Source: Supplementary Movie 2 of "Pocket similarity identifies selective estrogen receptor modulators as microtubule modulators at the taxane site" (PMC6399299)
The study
The authors compare drug-binding pockets by computer, choose a set of selective estrogen receptor modulators (SERMs), and test in cells and with purified tubulin whether these compounds act on microtubules, cell growth and cell survival.

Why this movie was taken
It is one of a set of live-imaging movies, one per treatment, alongside a vehicle (DMSO) control filmed separately. Here hTERT-RPE1 human epithelial cells are treated with 50 µM raloxifene (RAL), an approved SERM, added about 20–30 min before the first image. Red is YOYO-3, a dye used to count dead cells. Cells appear green; a green fluorescence channel was recorded, but the paper does not say what the green signal reports. Single panel, 10× objective, IncuCyte imaging at 37 °C. The printed clock runs from day 0, 0:00 to day 2, 4:00 (52 h) over 14 frames, about 4 h apart if evenly spaced. Scale bar 300 µm; field 1.70 × 1.27 mm.

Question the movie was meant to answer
Over about two days in this compound, does the number of cells change, and do cells die, and if so when?

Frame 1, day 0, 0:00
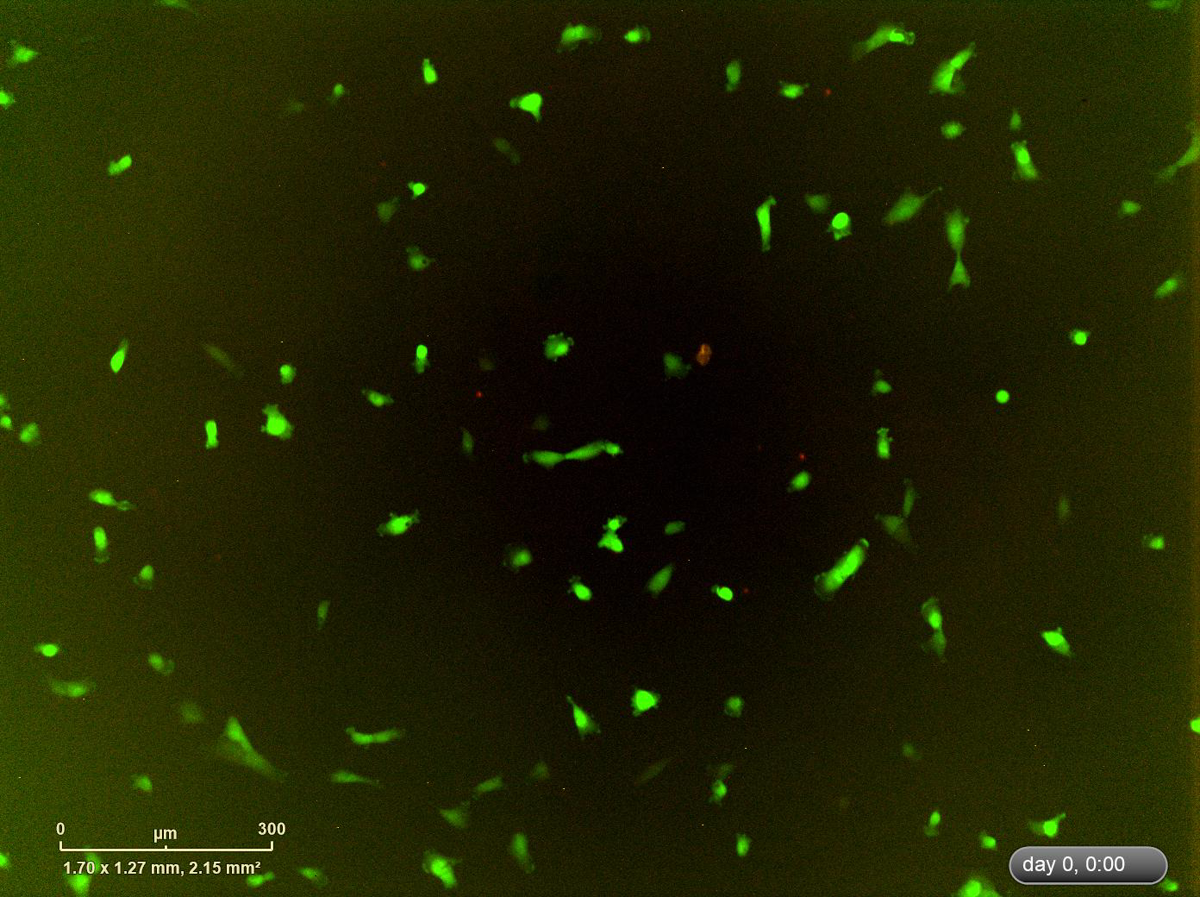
HTERT-RPE1 cells are immortalised, non-transformed human retinal epithelial cells that normally flatten, crawl and divide about once a day. They rely on microtubules to polarise and to build the mitotic spindle. Raloxifene binds estrogen receptors at nanomolar concentrations, so 50 µM tests what else it can do, including whether it disturbs microtubules, stops proliferation or kills. YOYO-3 cannot cross an intact plasma membrane; it lights up on DNA once the membrane fails, so it reports late death rather than the decision to die.

At this point the population is sparse, roughly a hundred cells with plenty of room to grow, and nearly all are still membrane-intact. Only one cell-sized body is clearly YOYO-3-positive, and the few tiny specks are probably debris. The unspecified green signal fills whole cells, perhaps a soluble protein, and is brightest where cells are compact and thick.

Many cells already look contracted or poorly spread: they are small and compact with ragged, knobbly margins, while others remain elongated. The drug has been present for only 20–30 minutes, but vehicle-treated cells at the same clock time are already more elongated, so early drug-linked retraction is the likelier reading. Incomplete spreading after plating remains possible, because no pre-drug frame shows this field. A few narrowly joined pairs could be daughters finishing division or simply touching neighbours.

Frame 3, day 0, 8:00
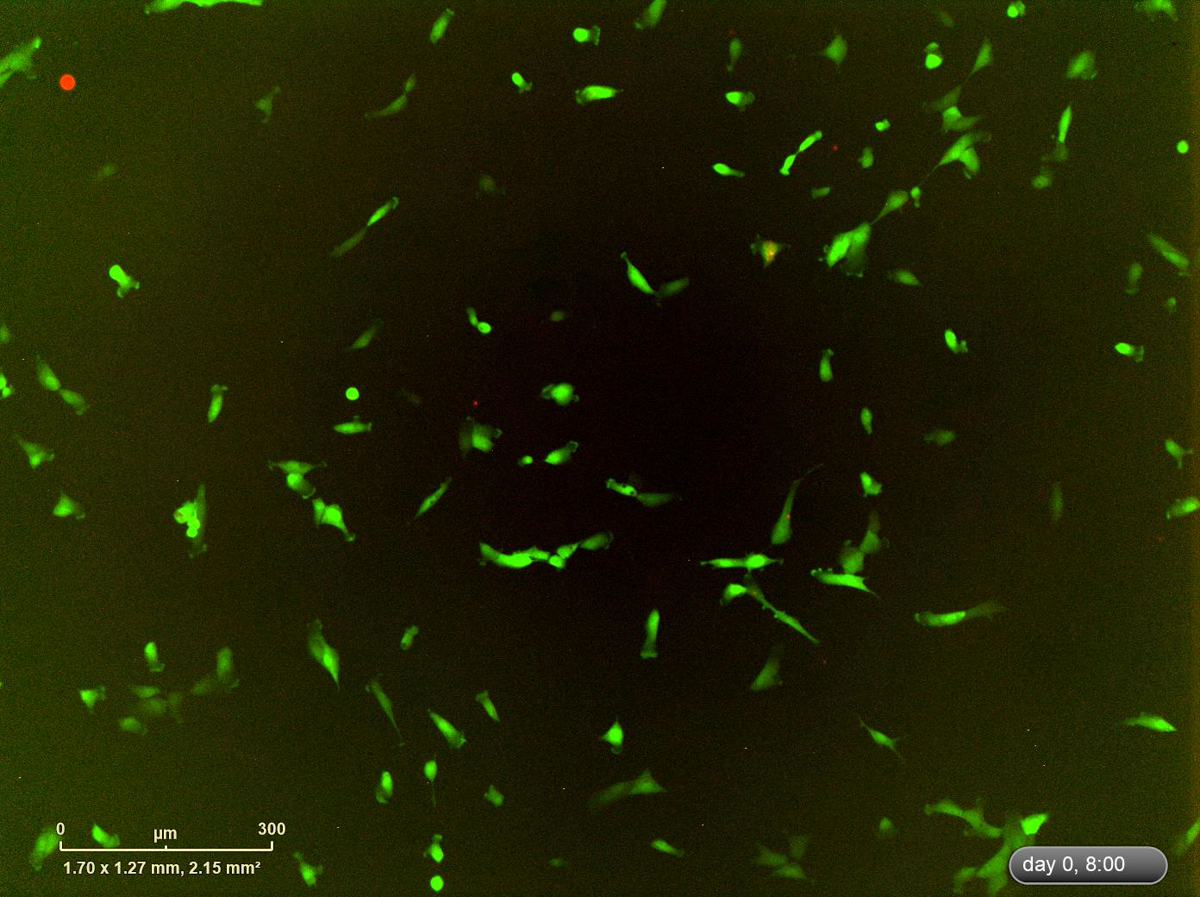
Over these eight hours the cells remain alive and motile, and many become more polarised. Compact cells give way to spindle shapes with a lobed front and a narrow tail, and the neighbours rearrange into touching groups. Vehicle-treated cells were already elongated at 0:00, so this looks more like recovery from an early contraction than ordinary spreading after plating, although one field per treatment cannot settle it. In other cells, microtubules help maintain such long tails, so a complete collapse of the network seems unlikely, though partial disturbance would not show here.

Some cells probably still divide: rounded, paired bodies at 4:00 look like late cytokinesis, and isolated bright spheres at 8:00 could be in mitosis or detaching. Cell number rises by about a third, against about a half in vehicle; migration across the field edges could account for part of either rise.

YOYO-3 shows almost no new death. One smooth, round positive body about 26 µm wide appears by 4:00 and stays put, probably a dead, swollen cell; a much broader, faint disc seen only at 4:00 is probably a floating body out of focus. The original positive body, bare at 0:00, has moved about 75 µm by 4:00 and now sits on or in a living cell, perhaps carried along or engulfed.

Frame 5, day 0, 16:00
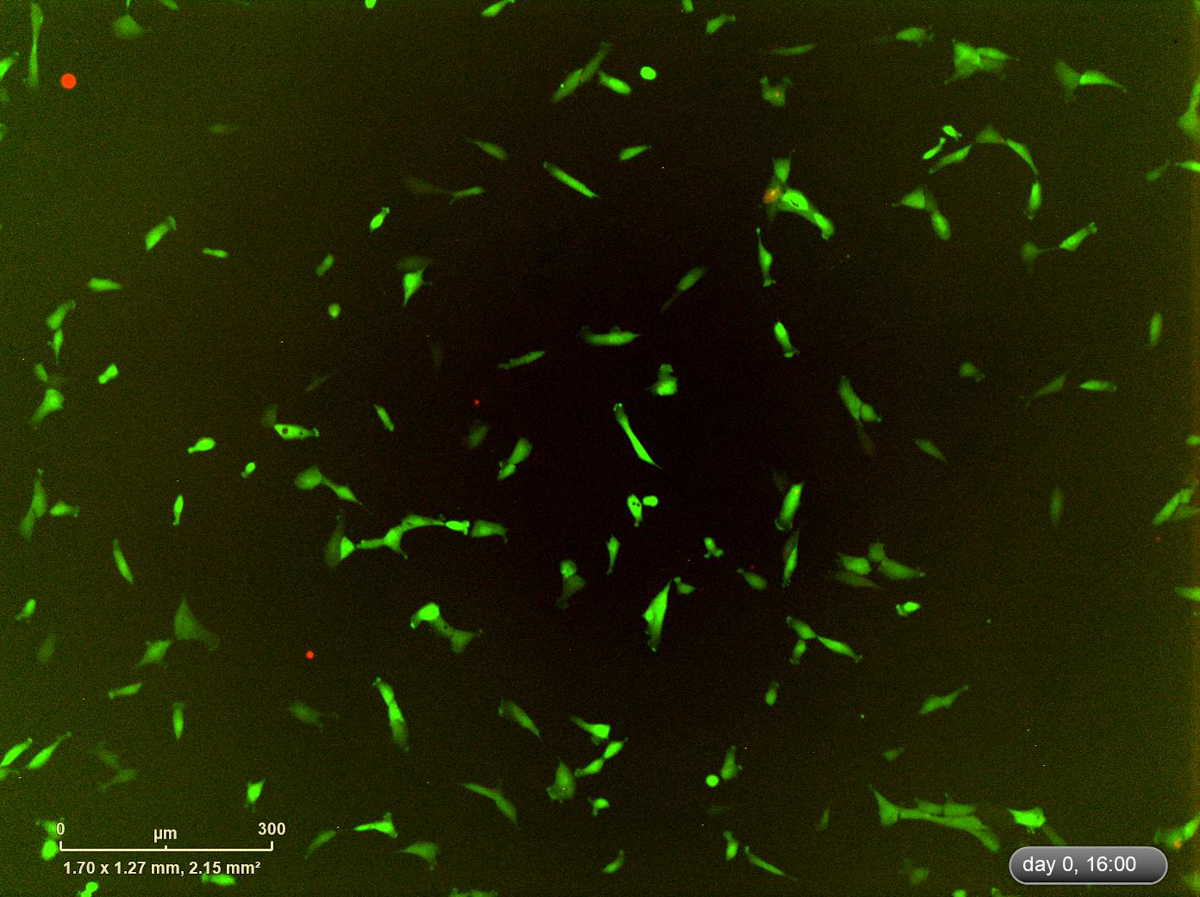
The population survives its first 16 hours in raloxifene and keeps crawling. Most cells are still spindle-shaped or lobed at one end, and the touching groups break up and reform between images, so adhesion and polarity remain dynamic.

Cell number is now about half as high again as at 0:00, so cells are dividing, migrating in, or both. That is only somewhat below the roughly 1.7-fold rise of vehicle-treated cells over the same hours, so any brake on growth is still mild. The bright spheres seen at 8:00 are gone from their places by 12:00; about half a dozen rounded cells are present at 12:00 and fewer at 16:00. A strong spindle block, as with classical microtubule poisons, should make mitotic cells accumulate; that is not happening, though weaker spindle disturbance remains possible.

Membrane failure stays rare: one small, compact YOYO-3 body appears by 12:00, probably a shrunken nucleus or fragment. By 16:00 it, or a matching body, lies about 160 µm away with no cell clearly touching it, so it may be loose. The earlier positive material still travels with a living cell or group, supporting carriage or engulfment.

A few cells contain dark round holes, probably vacuoles. In one such cell at 12:00, and a similar one at 16:00, the cavity holds weak YOYO-3 signal, so some may be phagosomes. Raloxifene is a cationic amphiphilic drug, and such drugs can swell lysosomes, but this link is a guess.

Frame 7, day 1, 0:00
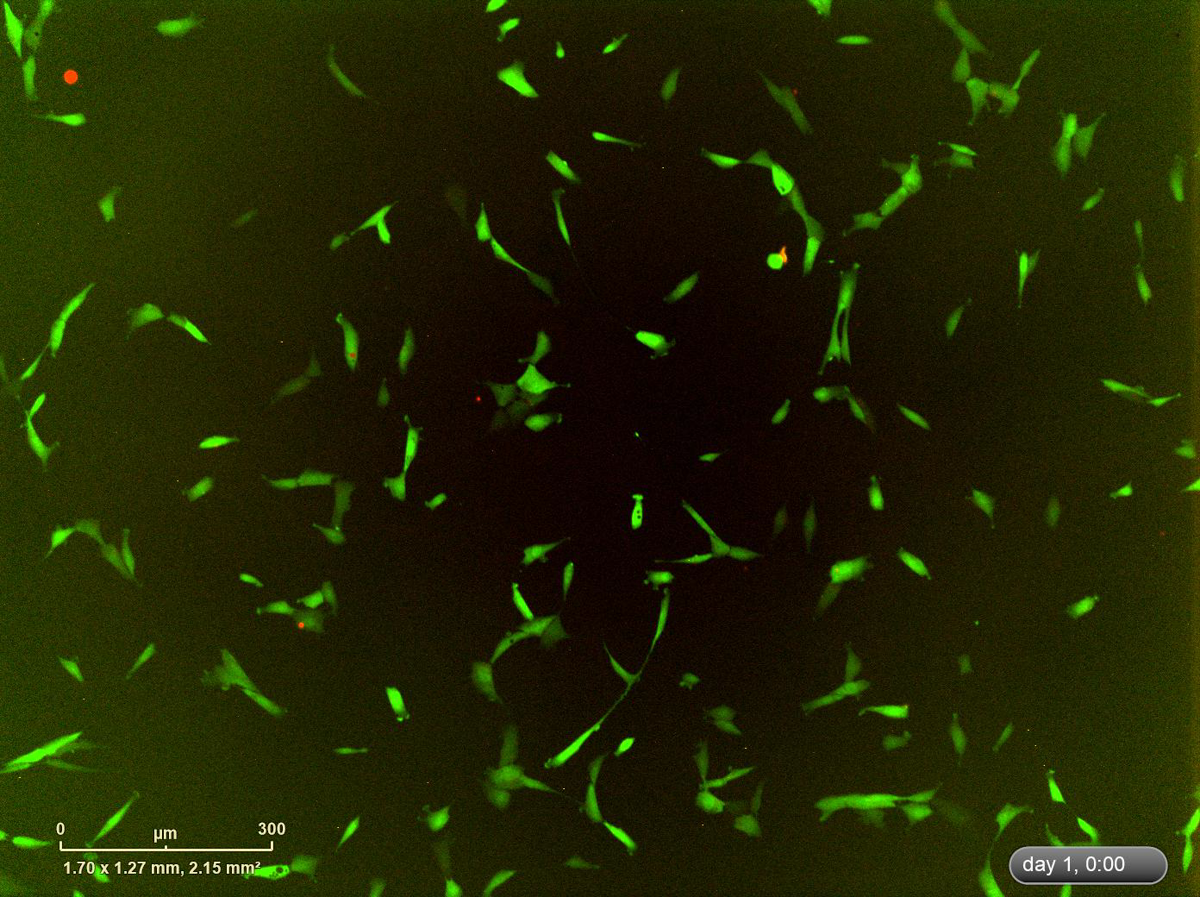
The cells get through their first day in raloxifene alive, still crawling and polarised. One spindle cell drew out a long thin tail by 20:00, and by day 1, 0:00 it forms part of a chain roughly 300 µm long. Such extension argues further against total microtubule collapse, although slow release of the rear could also lengthen a tail.

Proliferation now lags: cell number is about 1.7 times the starting count, up slightly since 16:00, while vehicle-treated cells have more than doubled. Rounded cells have become rarer here but stay common in vehicle, so any slowing probably occurs in interphase rather than by arrest in mitosis, though four-hour sampling misses most divisions.

No wave of membrane failure appears. Living cells reach the small, loose YOYO-3 body by 20:00, and it then shifts about 35 µm with them. A spindle cell contains a weak YOYO-3 spot from 20:00, possibly engulfed debris, which strengthens the idea that some apparent vacuoles are phagosomes. The long-carried positive material now lies against a rounded cell, which could be dividing, detaching or dying.

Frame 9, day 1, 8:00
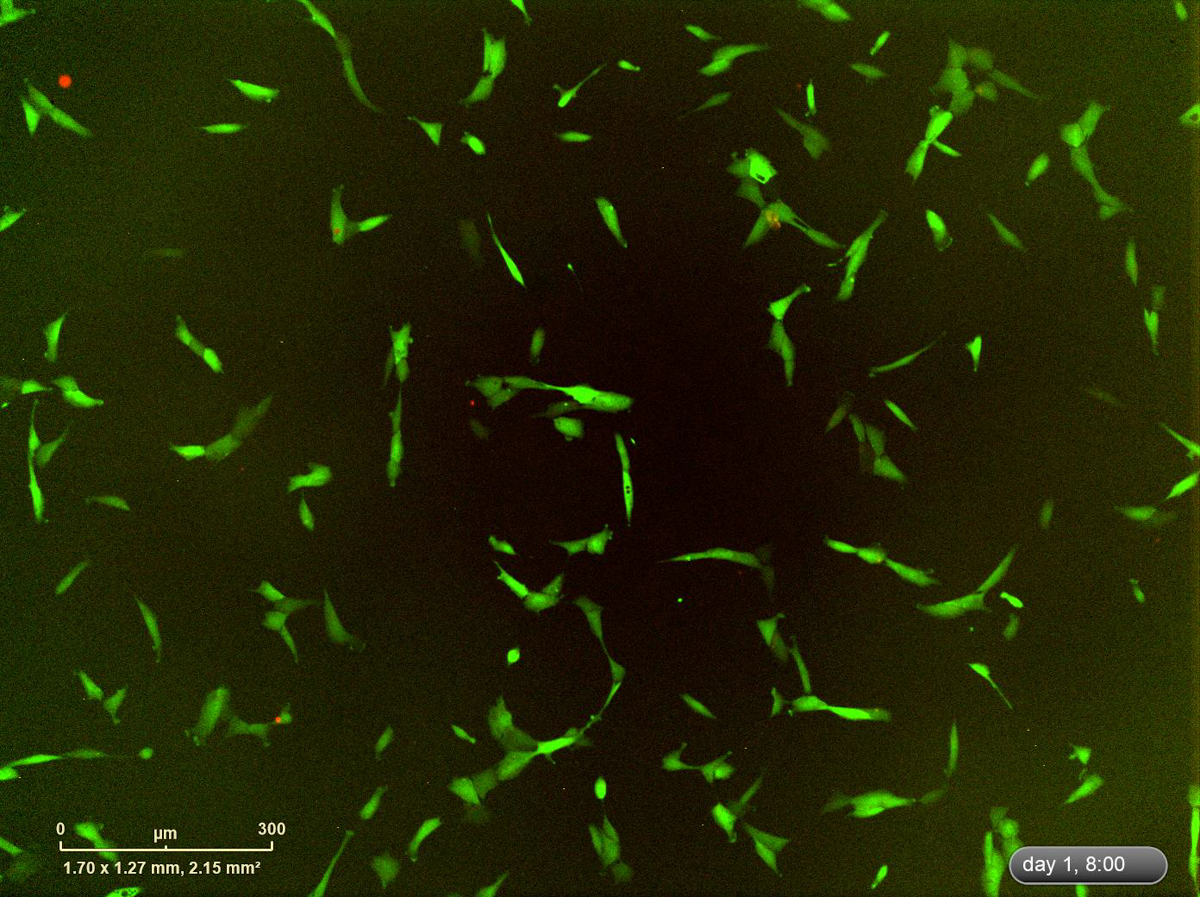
The cells remain viable and motile past 30 hours in raloxifene, with many still spindle-shaped and groups splitting and rejoining. Cell number changes little over these eight hours while the vehicle population gains about a fifth, so the population looks growth-limited rather than killed. Rounded cells remain scarce: one sphere appears at 4:00 and is gone from its place by 8:00, with two joined cells nearby that could be its daughters or simply neighbours. This again argues against sustained mitotic arrest.

The rounded cell touching YOYO-3-positive material has not visibly lost membrane integrity; by 4:00 it has probably respread, divided or moved. The positive material lies along a flattened cell, then breaks into dimmer spots within a living group and loses about a third of its signal, as could happen if dead-cell remains are engulfed and digested, or simply lie differently. Another spindle cell carries its weak spot about 180 µm over these eight hours, strengthening the engulfment reading. The small compact body lies on one living cell at 4:00 and against another, about 150 µm away, at 8:00.

One cell with several dark holes lengthens into a thin spindle and keeps them, so these probable vacuoles or phagosomes are compatible with survival and shape change.

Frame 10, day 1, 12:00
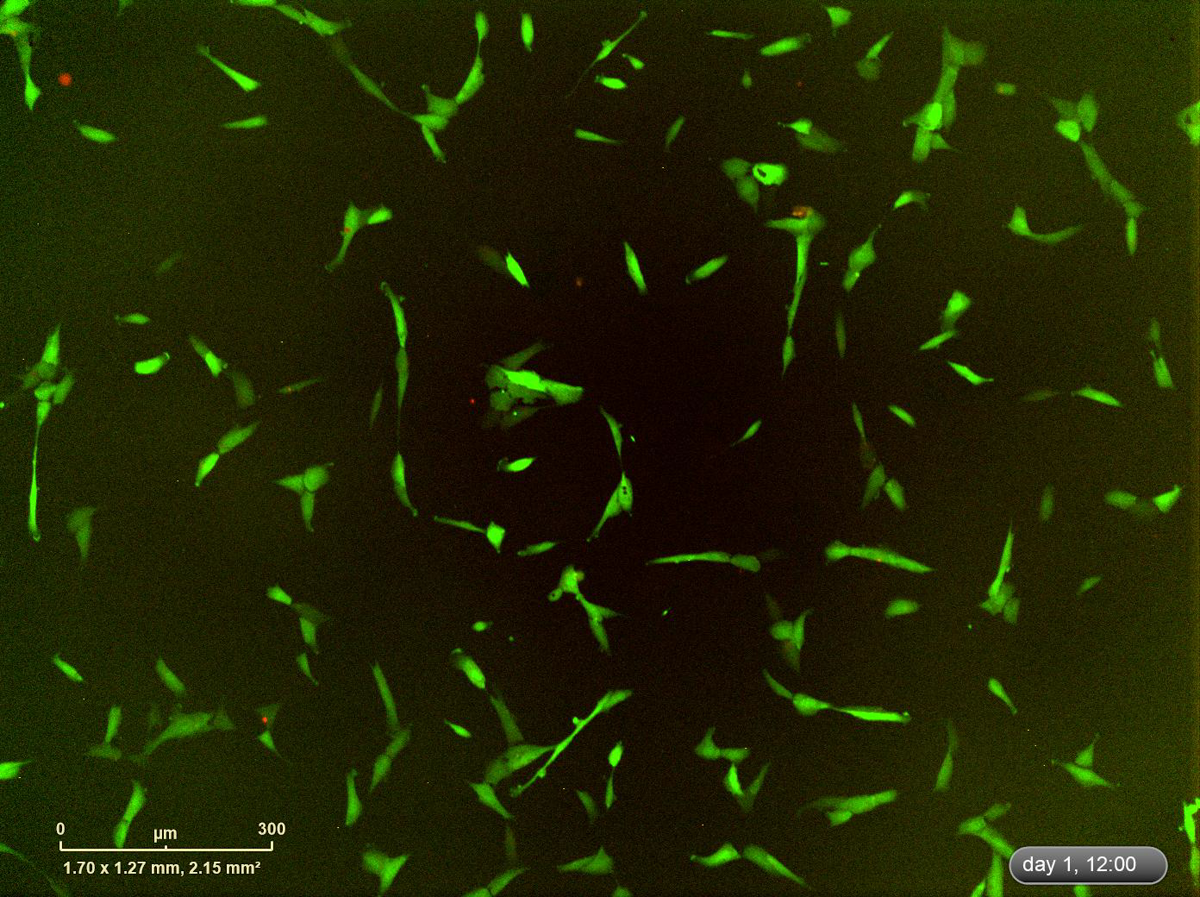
The cells pass 36 hours in raloxifene still mostly membrane-intact and changing shape. End-to-end contacts persist or reform, one chain spans about 320 µm through thin connecting processes, and an elongated central group pulls in to a compact cluster. The cytoskeleton and adhesions therefore still support both extension and retraction.

Cell number stays roughly level. Isolated round cells seen at 8:00 have respread, moved or divided; none is clearly held in mitosis, so the slow growth still fits delay in interphase better than a spindle block.

One faint YOYO-3 body appears about 25 µm from where a tiny, thin-tailed cell or fragment lay at 8:00, so that fragment may have lost its membrane. It is a single event, not the start of a wave. The larger positive remains now sit at the broad end of an elongated living chain, still carried or being digested.

Dark holes persist in two living cells, one with a single large cavity, so they are probably long-lived compartments rather than a prelude to rapid death.

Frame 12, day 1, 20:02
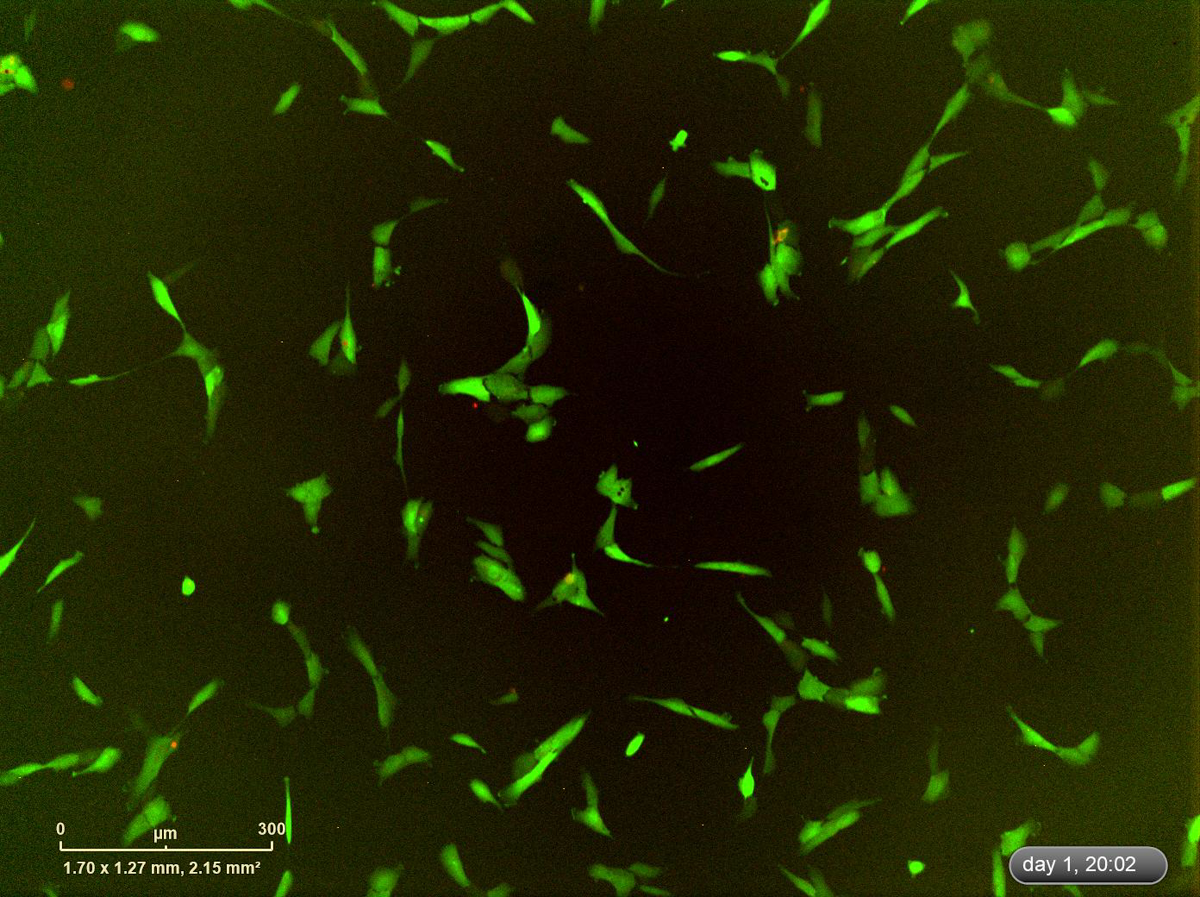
The population stays alive, adhesive and motile at about 44 hours in raloxifene. Cells increasingly sit in chains and clusters: the central group opens from a tight pile into a flatter patch with visible cell borders, and a long bundle of aligned cells assembles nearby. Spindle cells still extend and retract thin tails. Cell number stays roughly level, yet the cells together cover more ground, about a third more area per cell than at day 1, 0:00. They probably keep growing or spreading without dividing, so I still read this as restrained growth without mass death.

A few compact, bright cells are present. One stays in nearly the same place from 16:00 to 20:02 and becomes a narrower, pointed oval, so poor spreading or early detachment fits better than mitotic rounding, though delayed mitosis is not excluded. There is still no general build-up of rounded cells.

YOYO-3 reports no wave of death. The stationary round body loses about half its signal and a faint one dims, while other YOYO-3 bodies hold theirs, so general bleaching is unlikely; DNA breakdown, dye loss or a local lift out of focus could explain it. A positive spot becomes clear on a spread, three-armed cell, more consistent with attached or engulfed debris than its own death. The cell with paired dark holes broadens from a spindle yet keeps them, again showing that these compartments are tolerated.

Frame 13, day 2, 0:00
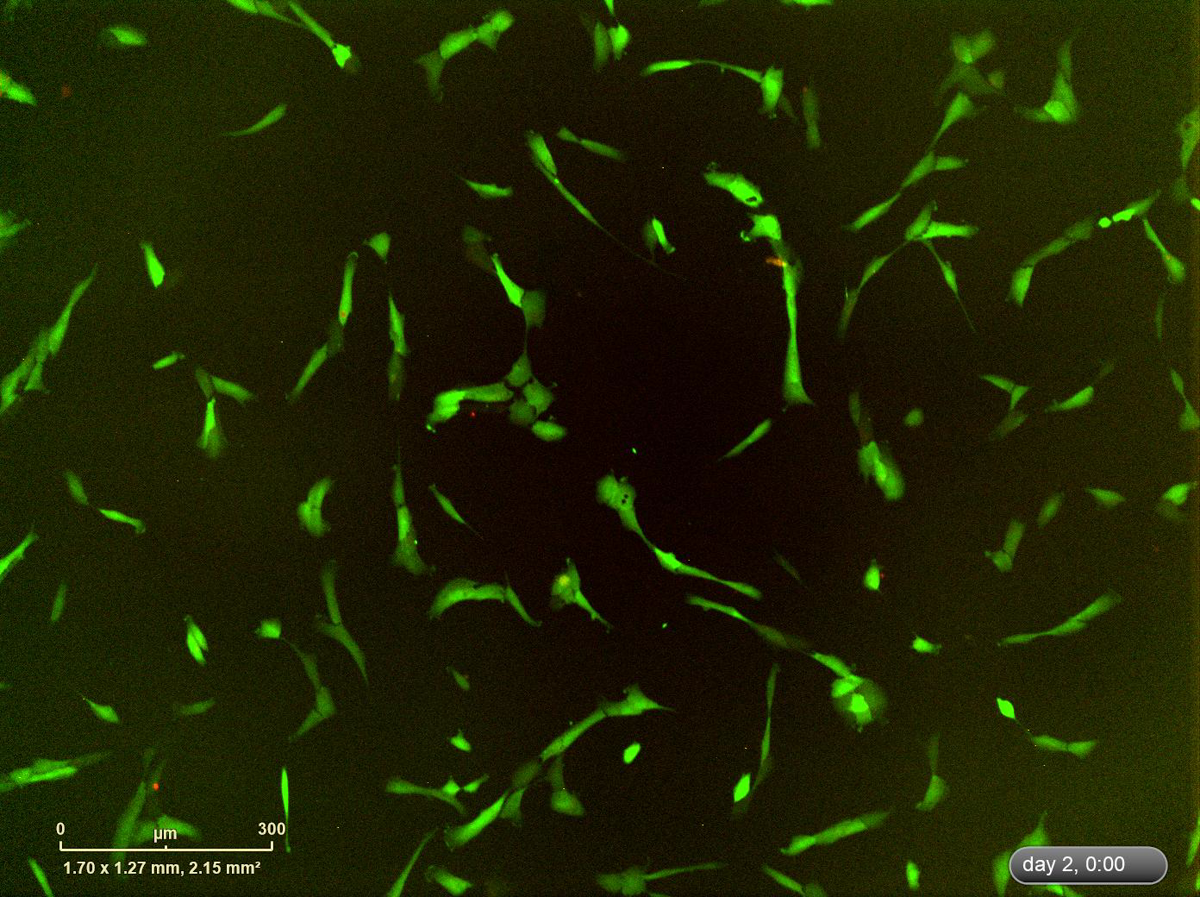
The cells reach 48 hours in raloxifene still adherent, motile and mostly membrane-intact, with no visible step up in number or wave of death. The compact group carrying YOYO-3-positive remains draws out into a strand about 250 µm long. The central patch loosens, leaving gaps between its cells and a thin bridge to an adjacent pair. Cells still generate traction and elongate, which argues further against total microtubule loss.

Near the lower edge, one bright, compact oval cell barely moves or changes, so it is more likely poorly spread or quiescent than in normal mitosis, though prolonged arrest cannot be excluded. Another compact body has left its place; a narrow, side-by-side pair about 75 µm away could be its daughters, or unrelated cells.

YOYO-3 spots mostly persist on or beside living cells, and some move with them, supporting carriage rather than fresh death. The paired holes and the single large cavity also persist in living cells.

